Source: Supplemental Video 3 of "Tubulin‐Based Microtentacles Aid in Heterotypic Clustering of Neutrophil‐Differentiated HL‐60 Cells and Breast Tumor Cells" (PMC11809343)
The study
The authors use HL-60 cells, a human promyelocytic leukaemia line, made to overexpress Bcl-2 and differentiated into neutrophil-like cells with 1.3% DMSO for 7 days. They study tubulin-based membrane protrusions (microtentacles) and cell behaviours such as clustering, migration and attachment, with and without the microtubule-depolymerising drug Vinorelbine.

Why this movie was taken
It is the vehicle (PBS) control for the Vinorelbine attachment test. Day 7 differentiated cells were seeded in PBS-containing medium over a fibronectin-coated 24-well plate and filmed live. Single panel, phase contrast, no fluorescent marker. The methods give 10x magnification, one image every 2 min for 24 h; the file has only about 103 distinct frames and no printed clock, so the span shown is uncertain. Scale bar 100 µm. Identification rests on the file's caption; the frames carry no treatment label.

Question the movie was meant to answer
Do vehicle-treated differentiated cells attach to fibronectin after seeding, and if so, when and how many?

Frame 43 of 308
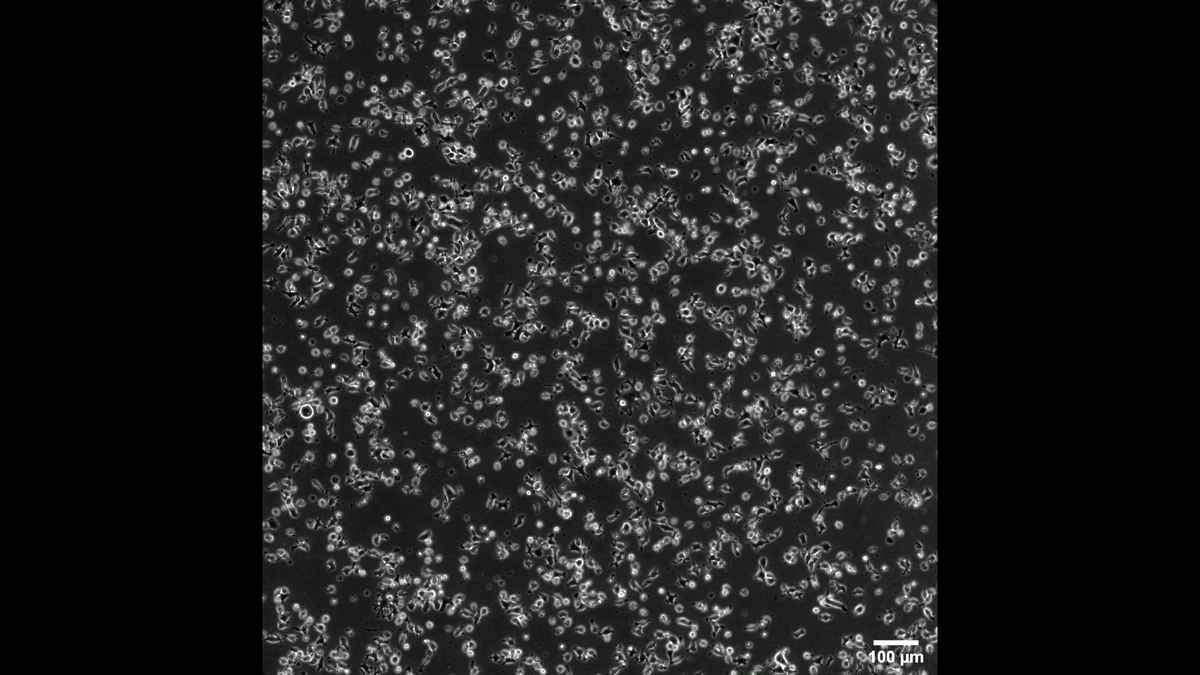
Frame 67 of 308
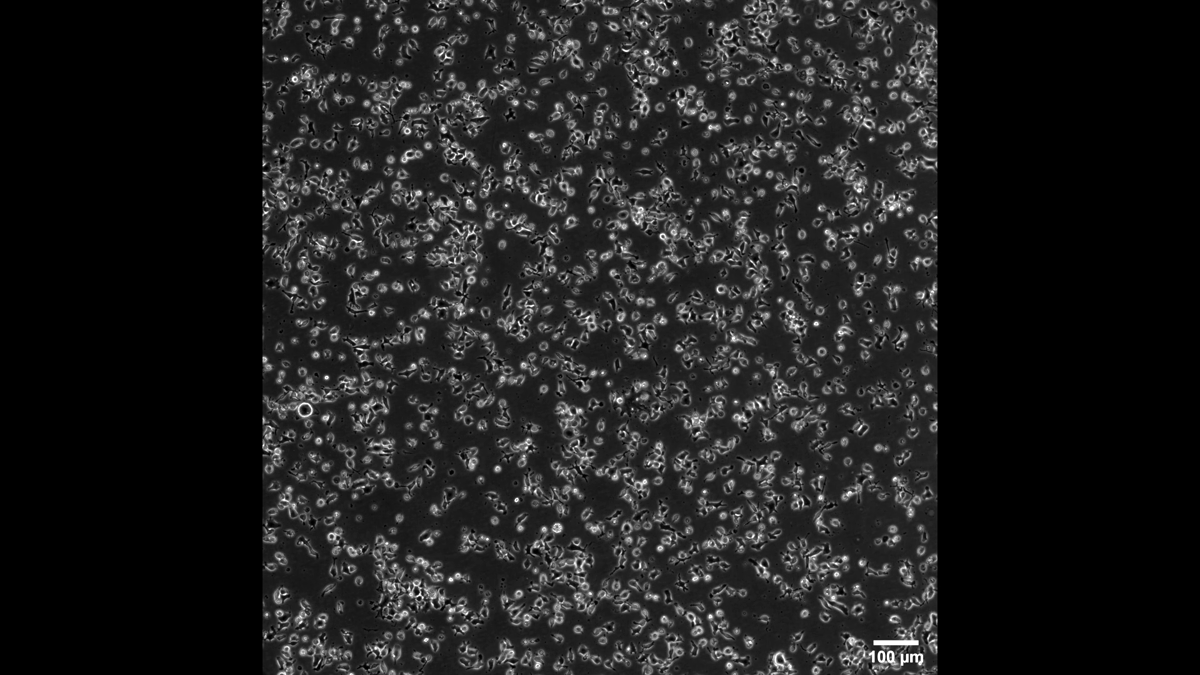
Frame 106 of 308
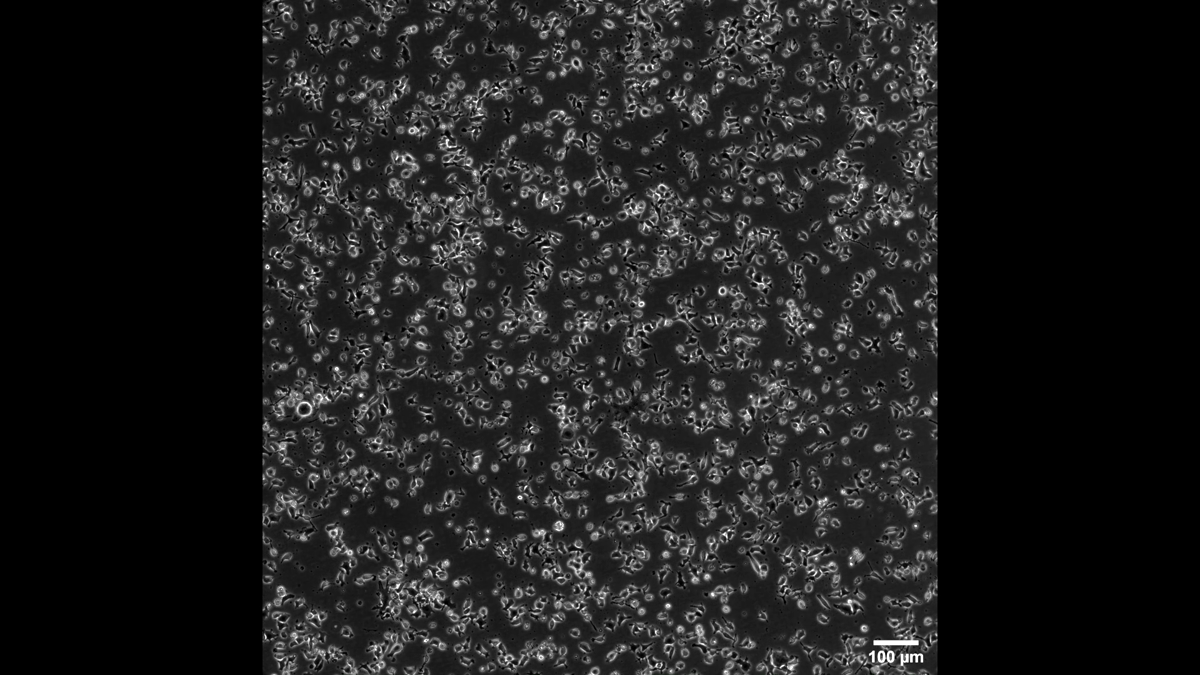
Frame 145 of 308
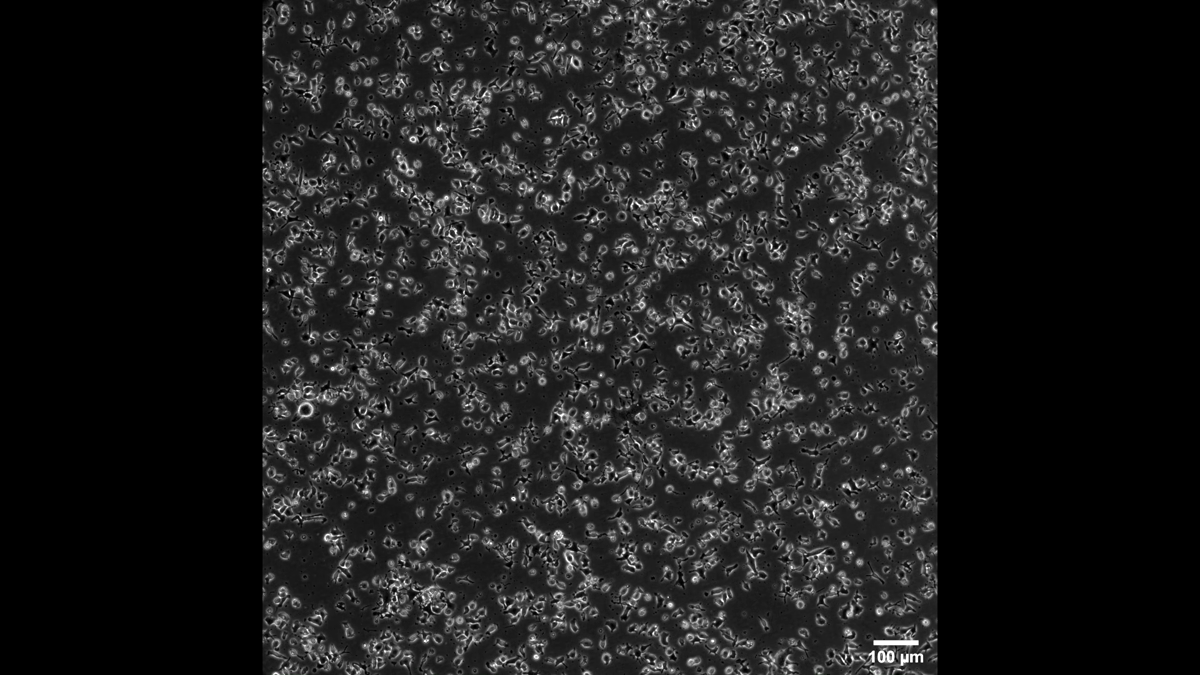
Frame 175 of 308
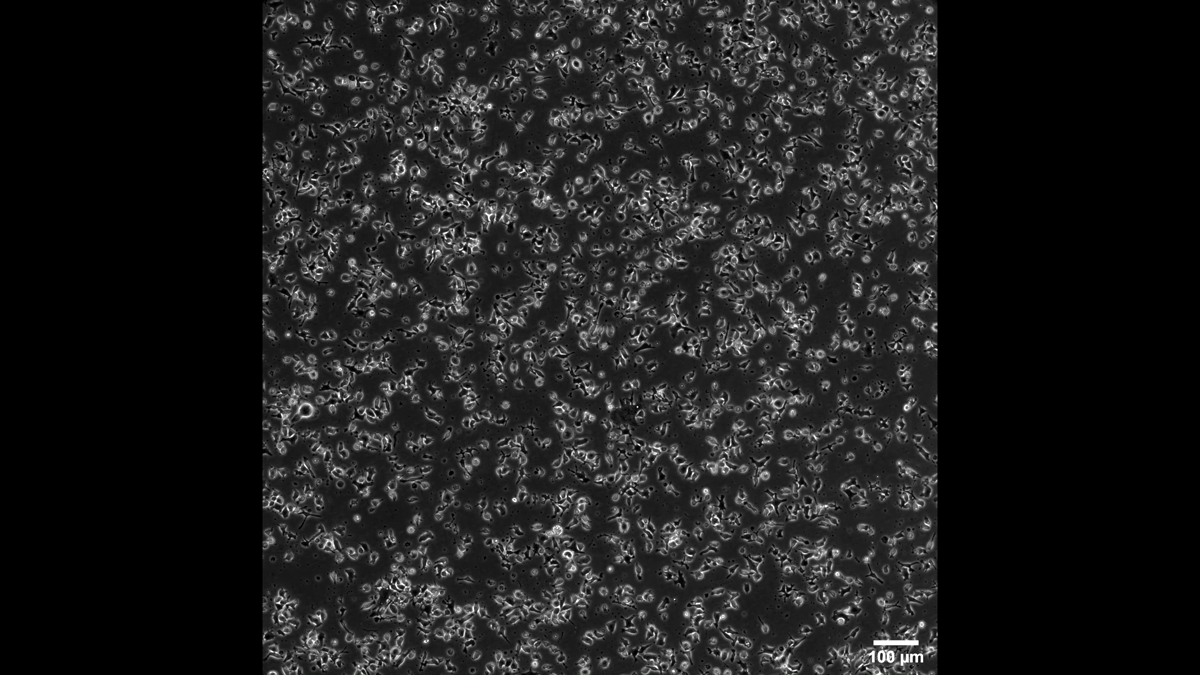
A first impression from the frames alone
The giant flat cell may take up a small cell and keep a bright remnant. Seen: a small, brilliantly bright round cell sits on the giant at about frames 43-67 and is not distinct by about frames 79-106. From about frame 158 to 298 a much smaller, point-like bright body stays with the granular sheet while motile neighbours come and go. Known: macrophage-like cells can engulf dying neighbours, and HL-60 is bipotent. Inference: efferocytosis followed by a persistent residual body or vacuole. The gap between the two bright objects means they may be unrelated. If it is engulfment, a rare phagocyte is clearing cells in a culture treated as uniformly neutrophil-like.

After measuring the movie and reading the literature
Giant cell grows a bright body, without engulfment
In one giant flat leukaemia-line cell, the bright small cell thought to be eaten instead appears to flatten beside it, and a separate tiny bright speck appears later at the giant's edge and grows within its outline.

The claimed engulfment fails its main test in the only case available (one giant, one bright cell). What cannot be tested here comes first: without depth sections or dyes, nobody can say from this movie whether anything is inside the giant rather than on it, or what it contains.

The first reader saw a brilliant small cell on a giant flat cell and, much later, a bright point staying with the giant, and joined the two. Both objects are real; the link is not supported.

The giant lies just below and right of the field centre. The brilliant cell touches it from the first image, moves slowly up and left, and at frame 73 is still bright and has not shrunk. In the next distinct image a thin spread cell occupies that place at the giant's upper-left border, and it stays for about eighty file frames, becoming an ordinary grey neighbour. Loss of the bright halo on flattening is the ordinary explanation in an attachment assay; I did not count how many other cells do it so abruptly. Identity rests on position across one interval.

The late point starts about 19 pixels away, on a notch or strip at the giant's upper-right edge, and is separate by about frame 145. A dim feature on that strip can be tracked back to frame 97, so its exact start is uncertain. It then grows: fitted volume about 3.5-fold while the giant is flat and about five-fold by the end, the last part perhaps inflated by saturation and a rising background. Its raw gain of 2.5-fold is the only one above 1.8 among 112 long-lived spots in this movie, with 0 of 167 in Video 2 and 0 of 25 in Video 4. Those are mixed objects, and giants were not sought in the other movies. The point shifts 3-4 pixels, four fixed dots 0.1-1.4 net, one wandering up to about 2. It stays within the outline as the giant contracts.

So the growing point is seen; that it is internal is likely but inferred; its cause is untested. A vacuole, phagosome, lipid droplet or a particle on top all remain possible.

The paper uses this video only to show reattachment. Figures 5 and 6 and the supplement legends mention no giant cell or inclusion. The nearest paper I opened describes giant phagocytes arising from neutrophils; only the time course of one growing inclusion would be new. A lipid dye, a fluid-phase tracer or a pH-sensitive label with depth sections would identify it.

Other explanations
1. Efferocytosis of the bright cell leaving a residual body (first reader). For: both lie on the same giant. Against: a spread cell remains where the bright one was; 20 images and about 19 px separate the two objects; the point grows. About 3%.
2. Uptake of a small piece of a neighbour or debris, then swelling. For: the point separates from a strip or notch at frames 133-145. Against: no cup seen, the strip may be the giant's own edge. About 20% (a subset of the internal-body reading).
3. Debris fixed to the plastic. For: the shift is small. Against: it exceeds that of four fixed dots, and the point grows. About 8%.
4. Particle, bleb or microvesicle on top of the giant. For: phase contrast cannot tell top from inside, and motion and outline fit equally. About 25%.
5. Focus drift, halo or thickening enlarging the signal. For: background rises late. Against: about 3.5-fold growth came before the giant rounded up, and 112 other spots have a median gain of 1.03. Under 10% for the whole effect.

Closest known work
Nearest opened: PMC4655297 (passages): human neutrophils spontaneously become long-lived giant phagocytes with large phagolysosomes that take up apoptotic remnants. Same: a rare very large cell in a neutrophil-type culture, possibly with a large inclusion. Differs: primary cells, marker-identified, uptake shown; here an HL-60 line, no markers, no uptake seen. What is left as new is only a time course of one inclusion growing in one giant. PMC9998916 (not opened, abstract): giant phagocytes resembling foam cells with massive lipid. PMC1716176 (opened): neutrophils engulf apoptotic neutrophils in mouse lung. PMC10417108 (opened): ATRA-NB4 neutrophil-like cells engulf apoptotic cells. PMC9630563 (opened): macrophage macropinosomes (0.2-10 µm) shrink as they resolve, which speaks against a plain macropinosome here.

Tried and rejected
A backward centroid track of the late point strayed onto a neighbour; replaced by Gaussian fits. Automatic drift from 25 dark dots failed, as most were moving cells; four dots were then measured at eight frames. The spot at (636,399) in frames 28-79 was tested as an earlier phase of the late point: it is gone by 82; the dim strip feature tracked from 97 leaves a weaker link possible. A first all-movie spot search returned no output; faster versions recovered the known point as positive control. A first look in the wrong area was discarded. Not run: a search for giants in the other movies, a count of how often bright cells flatten within one interval, and spot analysis of S1; no calls remain.

